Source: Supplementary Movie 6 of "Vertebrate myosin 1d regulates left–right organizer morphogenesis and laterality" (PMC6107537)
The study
The authors make zebrafish myo1d mutants with TALENs and image living embryos to ask whether this actin-based motor has a role in Kupffer's vesicle (KV), the fluid-filled left-right organizer, which has a lumen lined by epithelial cells.

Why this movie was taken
It is the mutant half of a pair; Supplementary Movie 5 shows the same view in an embryo without the mutation. The embryo is a maternal-zygotic myo1d mutant carrying Tg(dusp6:GFP-MA), which labels the membranes of KV cells with GFP, including the outlines of vacuole-like structures inside them. It is a live confocal recording at about the 3-somite stage. Single panel, one channel; the display appears to be inverted greyscale, so labelled membrane looks dark. The printed clock runs from 0.00 to 19.00 min over 20 frames, about 1 min apart. A scale bar is drawn, but its length is not stated for this movie.

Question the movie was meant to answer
In KV epithelial cells lacking myo1d, what do the vacuole-like structures look like, and how do they behave over time relative to the lumen?

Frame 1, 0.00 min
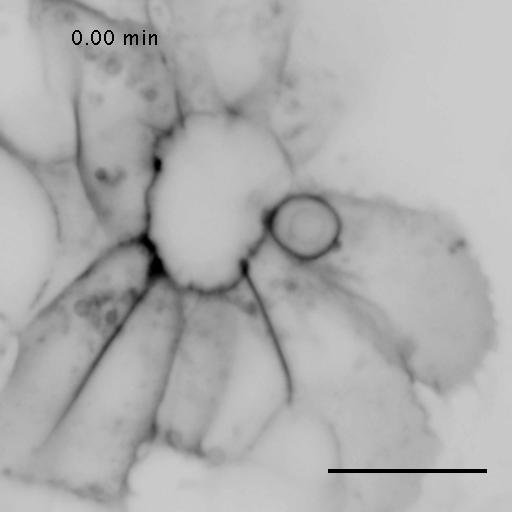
Kupffer's vesicle is a closed epithelial sac whose cells turn their apical faces toward a shared, fluid-filled lumen. In zebrafish generally, ion transport, notably chloride secretion through CFTR, draws in water and expands this lumen, and motile cilia then drive the directional flow that helps set left and right. Expansion also demands apical membrane, which vesicle traffic can supply. Myo1d, a motor that links membrane to actin, could move or tether such compartments, so this mutant tests whether vacuole-like structures still travel to the lumen and deliver membrane and fluid there.

At the start, the mutant epithelium has already polarised and opened a single lumen: elongated cells radiate from it, and GFP-MA concentrates along much of the apical lining and most strongly where neighbouring cells meet. One cell holds a large, round vacuole about half as wide as the lumen, pressed against the apical side with dense membrane at the contact. A fainter ring within it may be an internal vesicle or membrane from another depth. Other cells carry only small vesicles, some clustered well away from the apical surface. The large vacuole's limiting membrane looks intact, so it appears close to the lumen but not visibly open to it; one frame cannot tell whether it is arriving, stalled or forming there.

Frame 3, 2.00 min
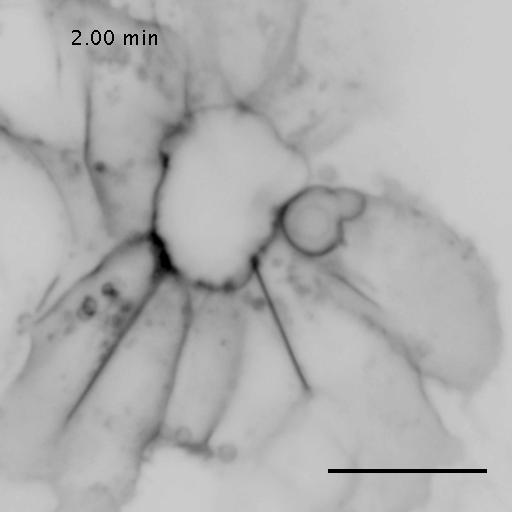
The large vacuole stays pressed against the apical surface without opening into the lumen, but its shape is no longer stable. It is still round at 1 min, and by 2 min it carries a rounded lobe on the side facing away from the lumen. A smaller vacuole may be fusing there, since the outline looks nearly continuous around both parts with notches where they meet, but the lobe could also be membrane budding off, or a neighbour moving into focus and merely touching. Either way, membrane is being remodelled at the vacuole's rear rather than at its lumenal contact, which remains dense and closed. The vacuole moves only with the whole vesicle, so it makes no net advance toward the lumen.

The fainter inner ring persists, making a chance overlap less likely. In another cell, the small ring-shaped vesicles rearrange within a minute but show no clear progress toward the apical side. Vesicles in this mutant are therefore not frozen; what they may lack is directed movement, though two minutes is too short to say.

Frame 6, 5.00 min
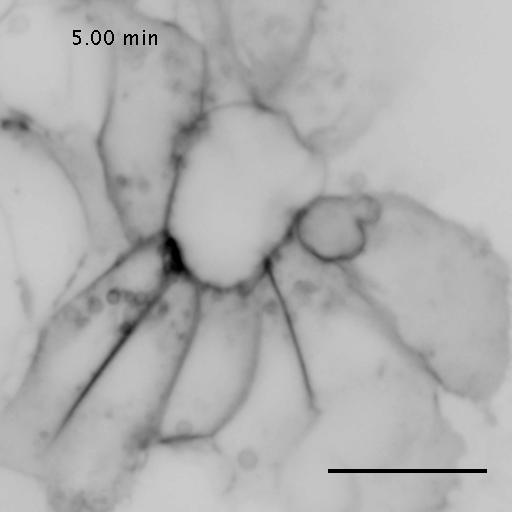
The large vacuole's rear is being pulled or pushed out of shape while its front stays docked at the apical surface. Its rear lobe lengthens at 3 min. By 4 min the vacuole has two blunt arms with a deep cleft between them, and by 5 min the body has nearly rounded up again, leaving a small lobe with a notched neck. This quick reversal suggests a slack membrane under changing force, probably from cytoskeletal motors or cytoplasmic flow, although Myo1d is absent. The persistent attachment makes a chance neighbour less likely, but fusion and budding both remain possible, as neither has been completed.

The vacuole neither opens into the lumen nor clearly shrinks. The lumen's cross-section nevertheless grows by about 5% from 2 to 5 min, so the organ is probably still taking in fluid without this vacuole's contents, although a small shift of the optical section could give the same gain. The faint inner ring is no longer evident, so it was less stable than I suggested. In the other cell, small vesicles regroup from a cluster into a row, still without clear apical progress.

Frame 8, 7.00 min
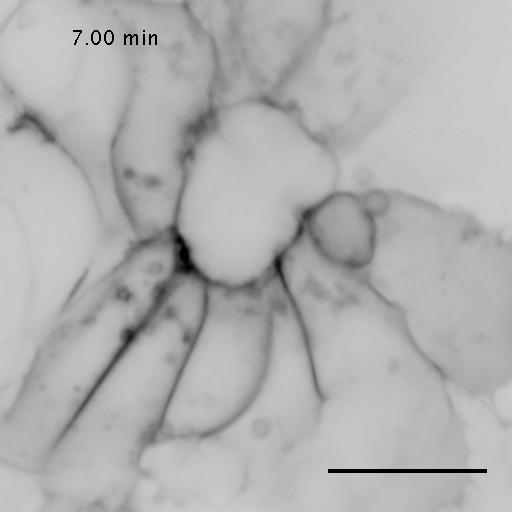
The large vacuole now seems to be separating from its rear lobe rather than absorbing it. The lobe is drawn out along the cell edge at 6 min, then by 7 min has rounded into a small ring that only touches the vacuole, whose own outline now looks closed between them. This favours budding over the fusion I first considered, although a neck outside the focal plane could still join them. If it is scission, membrane is leaving on the side away from the lumen, the opposite of apical delivery.

The vacuole body also changes from round to taller and angular, which fits a soft compartment squeezed by surrounding cortex or cytoplasm. It keeps its dense apical contact without opening, and the lumen stays about the same size.

In the cell with many vesicles, the row breaks up again, and a faint ring appears nearer the apical side. It may have come into focus from another depth, so it is not yet evidence of directed transport.

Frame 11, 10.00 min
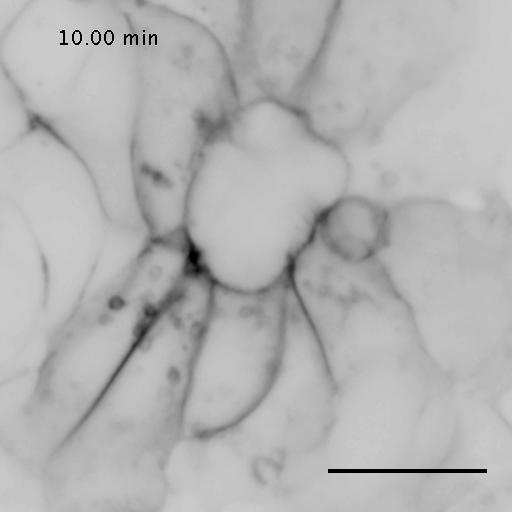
The rear lobe comes back into the large vacuole's outline, but the two do not seem to merge at once. By 8 min the separate small ring is gone and the vacuole has a broad shoulder in its place, with a membrane still running between shoulder and body. At 9 min this partition is an obvious curved arc, and by 10 min the body is nearly round, with the membrane doubled on the side away from the lumen, as if the lobe has been flattened against it. Delayed re-fusion, two closed compartments pressed together, or a neck that stayed open outside the focal plane would all explain this. Budding at 7 min therefore remains possible, but it did not carry membrane away: the vacuole alternates between lobed and round shapes without lasting transfer.

The vacuole stays docked at its dense apical contact without opening, and the lumen's cross-section grows by only about 2%. Elsewhere, a dense ring-shaped vesicle drifts slightly farther from the apical side, while others appear along a lateral membrane. This lack of apical progress is consistent with poor apical transport without Myo1d, but the control is needed to attribute it to the mutation.

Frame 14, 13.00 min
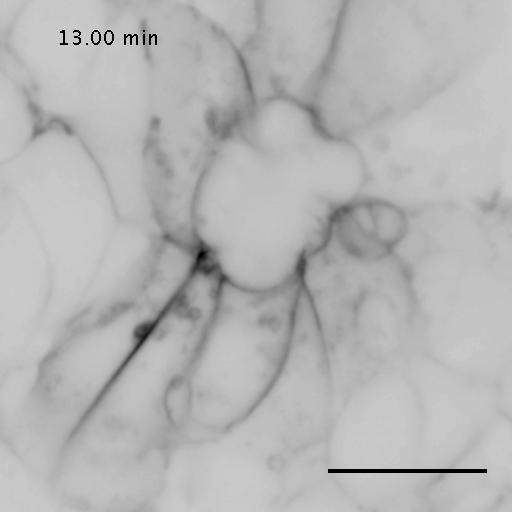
The large vacuole is again folding or subdividing, yet still not discharging. Its rounded body becomes angular at 11 min and widens by 12 min, when an internal membrane appears. By 13 min it is oval, with curved partitions dividing the interior. Infolding, or smaller vacuoles pressed together without fully fusing, would explain this; overlap from another depth remains possible. The dense apical contact persists with no opening, so the vacuole looks docked but stalled, although a few minutes cannot exclude slow delivery. The lumen's cross-section still gains about 5%, so it can apparently enlarge without this vacuole opening, unless the optical section is shifting.

In a cell beside the lumen, a dense vesicle appears to travel along the lateral membrane over three minutes, getting farther from the apical surface. Some vesicles may thus be carried by other motors on remaining tracks, in this case away from the lumen. In the cell with the lateral border nearby, a small ring instead shifts apically between 10 and 11 min and is then lost from view, so direction differs between vesicles. Another vacuole, elongated, appears near the end of a cell opposite the lumen by 12 min and remains there, having either swollen from a smaller vesicle or entered focus.

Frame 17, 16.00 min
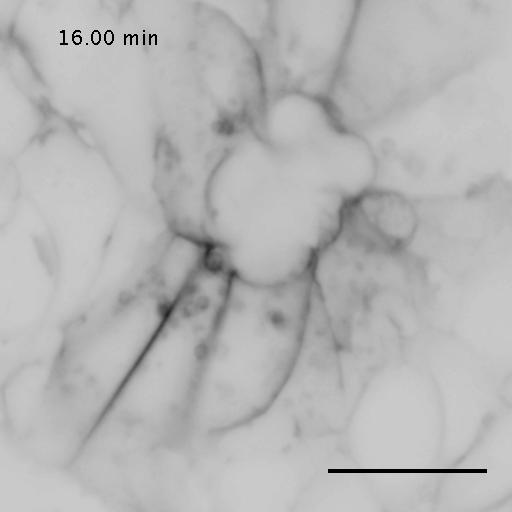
The large vacuole resolves into two unlike chambers without visibly emptying into the lumen. Its partitions simplify until, at 16 min, one clear, round chamber remains on the side away from the lumen, while the chamber next to the still-closed apical contact has turned hazy and dense. The combined outline is no smaller than at 13 min, so there is no sign that the vacuole as a whole has lost volume. The hazy chamber may be membrane seen face-on as the focal plane shifts, or folded membrane left after local fluid loss. The lumen's cross-section changes by only about 2%, which does not favour delivery.

Smaller vesicles now move apically. The dense vesicle on the lateral membrane reverses toward the lumen, and another, first seen beside the elongated vacuole, moves the same way along the neighbouring border, fastest in the last minute. Other motors probably drive this, though the elongated vacuole's disappearance hints at a focus shift. A small ring also sharpens just beneath the apical surface without opening, and two vesicles in the adjacent cell become one dense spot, by fusion or overlap. Without Myo1d, some vesicles still approach the lumen, but no delivery is visible.

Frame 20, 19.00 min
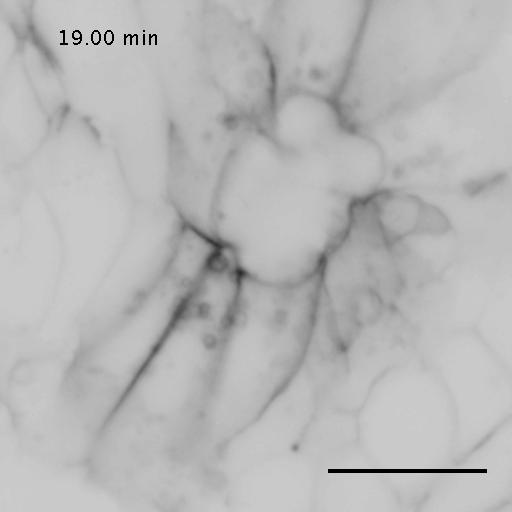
The large vacuole keeps reshaping behind a closed apical contact, so the movie ends without visible delivery. Its remaining chamber stretches away from the lumen by 18 min, then by 19 min there is a smaller round chamber with a dense, tapered pocket behind it. This renewed subdivision makes lasting fluid loss, which I raised at 16 min, less convincing than folding or a changing optical section.

The small ring beneath the apical surface stays there for all three minutes without opening. Beside a nearby lateral membrane, a pale vesicle moves toward the lumen between 17 and 18 min, then slows, while its neighbour barely advances; the earlier apical mover also stalls. The supposed fused spot fades to a faint ring, favouring overlap or defocus over fusion.

The lumen remains about the same size. Mutant vesicles can move and dock, but their apical progress is intermittent; only the control can show whether missing Myo1d explains this.

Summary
Kupffer's vesicle is an epithelial sac whose cells face a shared fluid-filled lumen; its growth needs fluid and apical membrane, which vesicle traffic could supply. In this mutant, GFP-MA outlines one large vacuole against the apical side and smaller vesicles in other cells. The large vacuole extends a rear lobe from 2 to 5 min, which looks separate at 7 min, is pressed back behind a partition at 8 to 9 min and is no longer distinct by 11 min. Curved partitions cross the vacuole at 13 min. Its combined outline keeps a similar area to 16 min, but the chamber next to the lumen turns hazy, and at 19 min a smaller clear chamber and a tapered pocket lie farther back.

Smaller vesicles cluster, regroup and move both ways along lateral borders, probably on remaining motors, with some approaching the lumen from 14 to 19 min. I saw no opening into the lumen. The lumen's cross-section still grows by roughly 15 to 20%, mostly before 13 min, so it can apparently enlarge without the large vacuole discharging, although a shifting optical section could contribute.

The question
Partly. Without myo1d, these cells contain one large vacuole, close to the lumen, and many small vesicles. The large one keeps remodelling without visible emptying (0, 5, 10, 13 and 19 min), ending with its clear chamber set back from the apical membrane. Small vesicles move, but apical progress is intermittent and sometimes reversed (10 to 19 min).

The control (Supplementary Movie 5) differs in one clear way. A large compartment beside its lumen, perhaps a vacuole or a pocket between cells, loses the membrane separating it from the lumen: this fades from about 5 min, is broadly open by 10 to 12 min, and the two spaces become continuous. The mutant's apical contact stays dense for all 19 min. Before that opening, the control lumen's section grows about 13% in 8 to 9 min, against about 11% in the mutant over the same time. The control also keeps some closed vesicles at its apical surface for many minutes, so a stationary docked vesicle is not itself a mutant trait. The pair therefore fits impaired delivery of large compartments, not a complete loss of movement or growth. One embryo of each kind and one vacuole followed well cannot establish that myo1d causes it; focus shifts hide some events, and brief or slow fusion could be missed at one-minute intervals. Independent work found Kupffer's vesicles smaller on average in maternal-zygotic myo1d mutants (PMC5955935).

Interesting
1. The lumen changes from a fairly smooth oval at 0 min to a lobed outline by 10 to 19 min, with ridges between bulges. Unequal apical tension or low lumen pressure could cause this. The shape change is clear; the cause is uncertain, and a shifting optical section could contribute. Volumetric imaging with an actin or myosin II reporter, plus laser cuts of apical junctions, would test it.

2. One wedge-shaped cell's two lateral membranes can be followed to a shared point at the lumen by 13 min, as if its apical face had closed. Their spacing deeper in the cell changes little from 5 to 13 min, while one border grows more distinct, so much of this may be the border coming into focus. Confidence in apical constriction is low; ZO-1 labelling in 3D would test it.

3. The large vacuole gains internal partitions without lasting division, suggesting slack membrane or several tightly packed compartments. Confidence is low to moderate. A fluid-phase dye with fast z-stacks, or correlative electron microscopy, would show whether the chambers connect.

